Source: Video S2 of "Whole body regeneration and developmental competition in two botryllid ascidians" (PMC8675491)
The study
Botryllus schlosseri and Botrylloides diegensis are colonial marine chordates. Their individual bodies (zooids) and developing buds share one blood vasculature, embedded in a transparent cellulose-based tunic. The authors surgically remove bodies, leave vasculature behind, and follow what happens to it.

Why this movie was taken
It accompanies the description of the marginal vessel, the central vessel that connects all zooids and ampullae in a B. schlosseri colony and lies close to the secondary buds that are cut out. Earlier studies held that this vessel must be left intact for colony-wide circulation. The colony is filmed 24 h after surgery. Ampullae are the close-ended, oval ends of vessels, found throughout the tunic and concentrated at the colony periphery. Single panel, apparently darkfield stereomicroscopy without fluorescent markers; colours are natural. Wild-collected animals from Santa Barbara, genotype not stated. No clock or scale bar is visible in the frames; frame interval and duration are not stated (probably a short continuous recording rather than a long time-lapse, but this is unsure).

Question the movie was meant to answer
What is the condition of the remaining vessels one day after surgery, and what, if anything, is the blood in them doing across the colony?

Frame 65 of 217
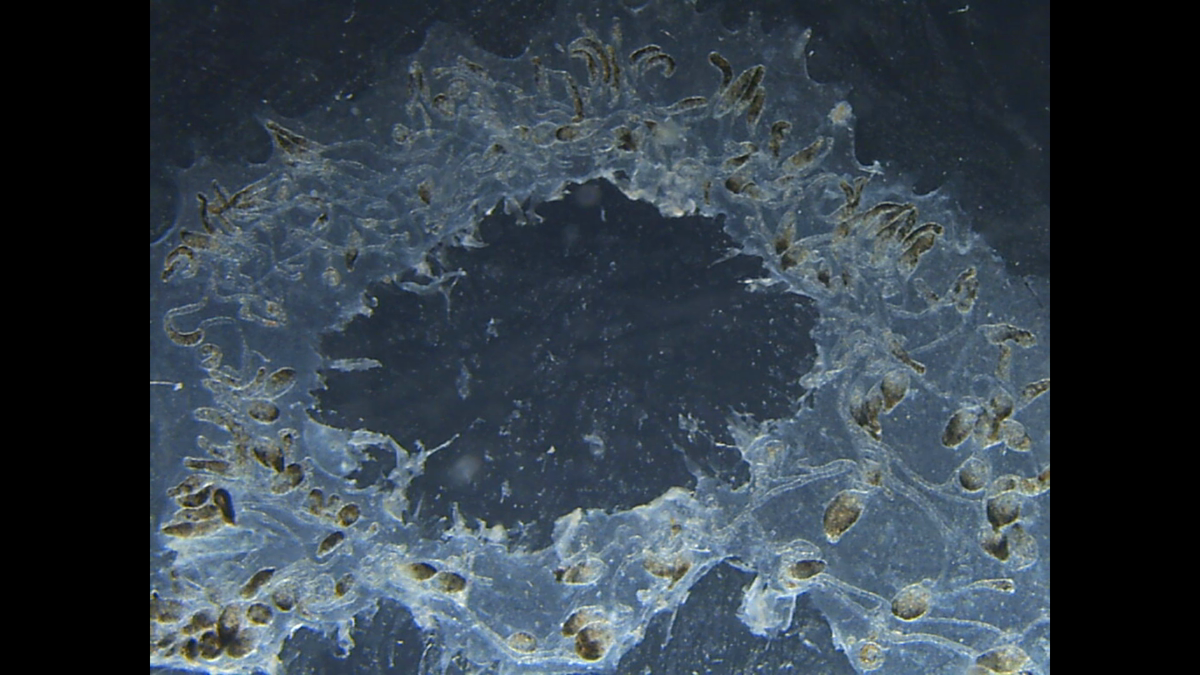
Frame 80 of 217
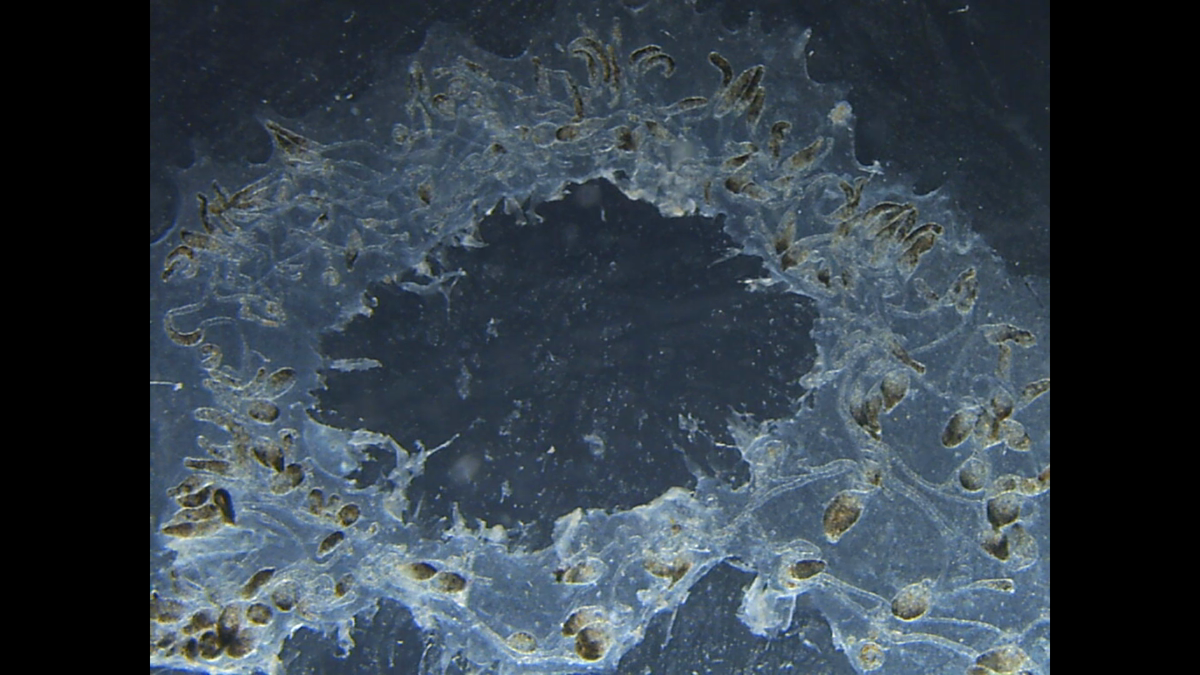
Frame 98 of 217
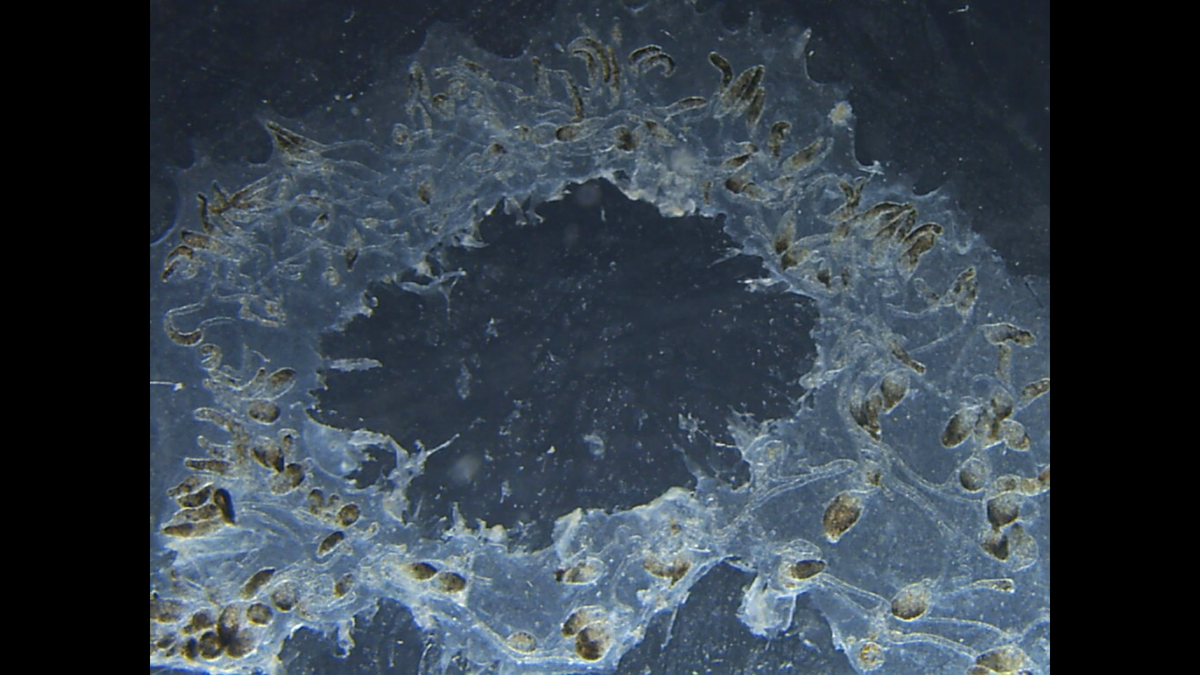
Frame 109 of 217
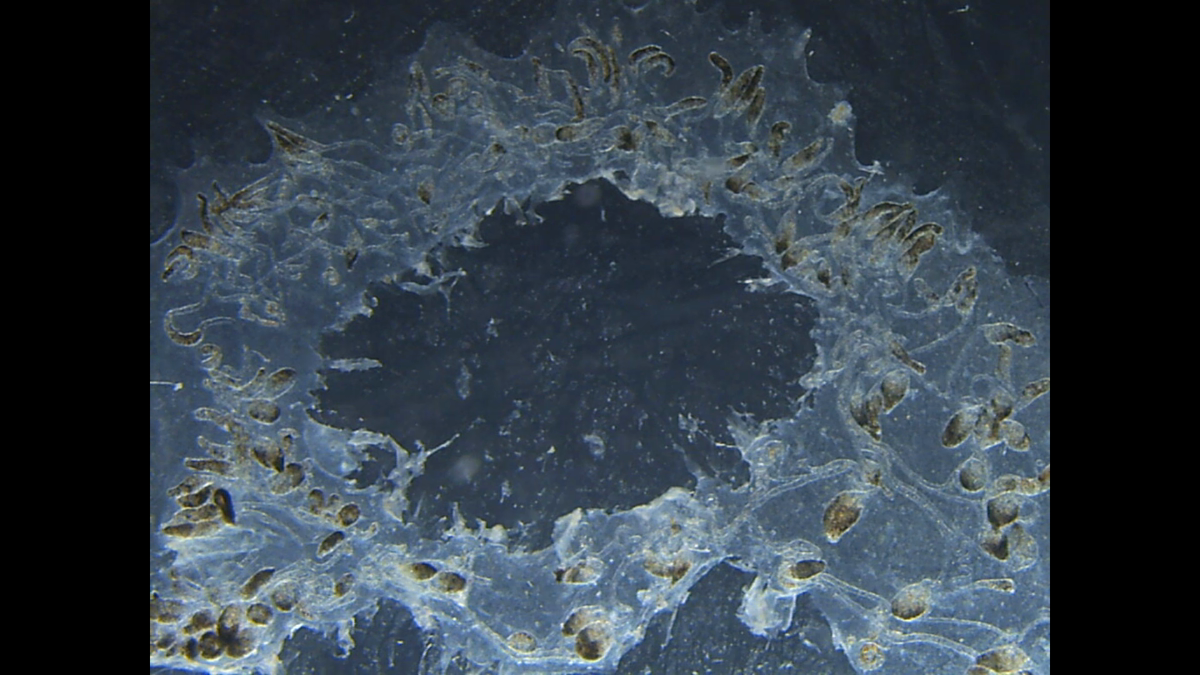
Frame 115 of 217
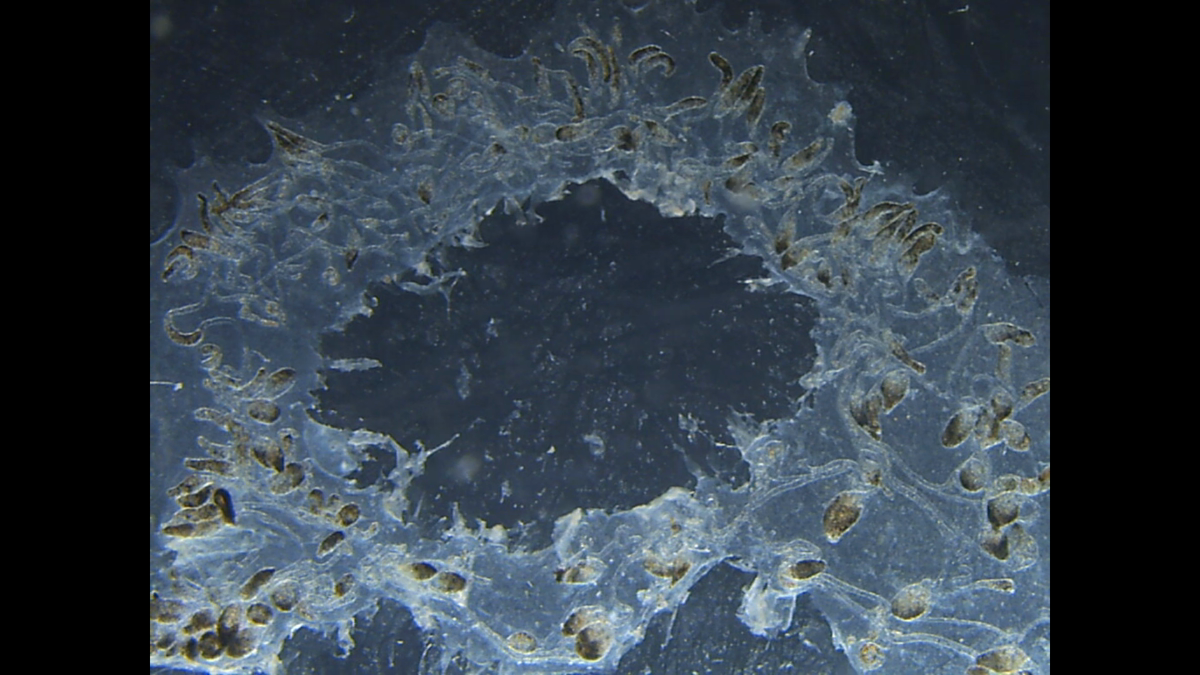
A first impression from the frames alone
The main flow reversal passes through the network branch by branch, taking tens of frames. Frames (from the notes): the near lower right vessels turn at about 66, a vessel at the right wound edge at about 70, the rounded right ampulla's vessel at about 77, parts of the upper border between about 86 and 110, and the lower left cluster at about 94. The far left of the border also starts early, by frame 80, so there may be more than one initiation site and not a single travelling front. Knowledge: a fluid network driven by one dominant pump should change direction almost together. Inference: several ampullar groups may act as loosely coupled pumps, possibly uncoupled by the surgery. Compliance of the ampullae could also delay some branches passively.

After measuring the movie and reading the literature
Heartless vessel network reverses its blood flow piecemeal
In one sea-squirt colony with all its bodies and hearts cut out, blood in the remaining vessels does not turn round all at once: each vessel reverses at its own time, and the blind-ended sacs on the vessels swell and shrink out of step, though what sets the timing was not established.

The colony in this film has had its zooids and buds removed, and with them their hearts, yet blood still streams through the ring of vessels around the wound. The first reader saw flow turn round at different times in different branches. That holds in this one colony.

After removing repeated frames and finding no drift, I traced 20 vessel paths and measured when flow passed through zero. A synthetic reversal was recovered to one frame. Of 25 segments with a clear crossing, 20 (on 15 vessel courses) turn between frames 66 and 116: most of the right and lower right at 66-84 with one stretch at 91, the lower left at 93-98, the upper border at 87-115. Most ranges are a few frames, so the 49-frame spread is real.

Two parts of the description fail. There is no single main reversal: four of the 25 segments do not turn in that window, and some vessels turn twice or three times. Nor does the reversal travel along the network. The lower right is earliest, which gives an overall correlation with path distance, but within the right side and beyond it distance predicts nothing (rho 0.10 and 0.16).

Do ampullae explain the timing? Only partly. 22 to 24 of 34 ampullae change area by more than texture-matched static patches. They do not act in unison: 35% of pairs move together and 39% oppositely. But they do not form regional groups either (permutation p=0.155). Ampullae peak when their nearby vessel reverses in 5 of 8 cases on the right, with two opposite, and in only 3 of 9 at the lower left, with three opposite. Volume balance, in which a vessel reverses when the sacs beyond it switch from net filling to net emptying, remains the simplest account, but the film does not separate active pumping from passive filling.

The injury explanation is untested. There is no film before surgery, and all four other movies are too sparsely sampled.

The source paper says flow is vigorous and kept up by ampullae; the six figures opened plot no flow. Reversal in single Botryllus vessels is published. The nearest paper reports slow ampullar contraction that is simultaneous across intact colonies. What is left as new is a network-wide map of staggered reversals and unsynchronised ampullae in one zooid-free colony: a modest new case of known ampullar pumping. A clocked film of one colony before and after surgery, over many cycles, would decide the rest.

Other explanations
A. Passive filling: one dominant pump, in or out of frame, charging vessels and ampullae of unequal compliance. About 35%. For: staggering needs no independent pumps, area curves cannot separate driver from driven, and the network continues beyond the frame. Against: no orderly delay with distance (rho 0.10 and 0.16) and opposite area changes among neighbouring upper ampullae (6 of 12 each way).

B. One contraction wave travelling from the lower right. About 5%. For: lower right earliest, rho 0.76 overall. Against: no trend within or beyond the right side; L and O turn before J and K; four segments do not turn in the window.

C. A surviving bud heart in or beyond the frame. About 3%. None was seen, but I did not search for one systematically.

D. Video or tracking artefact. About 2%. Repeats removed, no drift, crossings measured at slow speed, opposite behaviour in the same frames. Small ampulla changes are more exposed to artefact than vessel reversals.

E. Surgery uncoupled ampullae that normally act together. Not testable; no before-surgery or uninjured real-time film. It can be true alongside the main explanation or A, so no separate share is given.

F. The same staggering is normal in intact colonies. Also not testable here; the published synchrony concerns ampulla contraction, not flow reversal.

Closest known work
Nearest: PMC9720745 (J Exp Biol 2022; opened). Intact B. schlosseri: ampullae contract slowly (0.011 Hz, n=35 colonies) and are said to do so simultaneously across the colony, illustrated by two ampullae 5 mm apart at takeover. Same: slow ampullar volume rhythm. Differs: no zooid removal, no flow map. Left as new: reversal times across 25 segments in one zooid-free network, and 22 ampullae not in unison.

PMC8060491 (2021; opened): single-vessel kymographs of B. schlosseri with flow reversals marked. Same: reversal and method. Differs: one vessel at a time, intact colonies, no comparison across the network in the passages read.

PMC8882763 (2022; opened): hemocytes are propelled by hearts and by peristaltic movement of ampullae. Same: ampullar propulsion. Differs: no flow timing in the passages read.

PMC3988187 (opened): vessel regeneration; no flow timing in the passages read.

PMC4659590 (hydroid flow with stolon pulsation) and PMC5160921 (Corella circulation): search openings only. Mukai 1978 on botryllid circulation is cited by PMC9720745 but was not accessible; it may already describe unsynchronised ampullae.

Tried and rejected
My first reading, several out-of-phase regional groups of ampullae, was tested and not supported (permutation p=0.155). The J/K match to U3 and U6 is withdrawn as post hoc. A single front was tested and not supported. Dense optical-flow divergence with PCA was dominated by drifting out-of-focus debris. A null from the featureless wound field was large (median 2.4%, 90% 6.9%) and against most ampulla signals; it was replaced by texture-matched patches (median 1.2%, 90% 2.2%). The null threshold gives 24 ampullae unrounded and 22 when rounded to 0.022. Peak-locked zeros in fast or weak segments (J before 40, L2 before 50, P1, P2, N1, Kl) were not used. Real time could not be recovered; if the cycle were the published ~90 s, the 49-frame spread would be roughly a seventh to a quarter of a cycle (inference only).

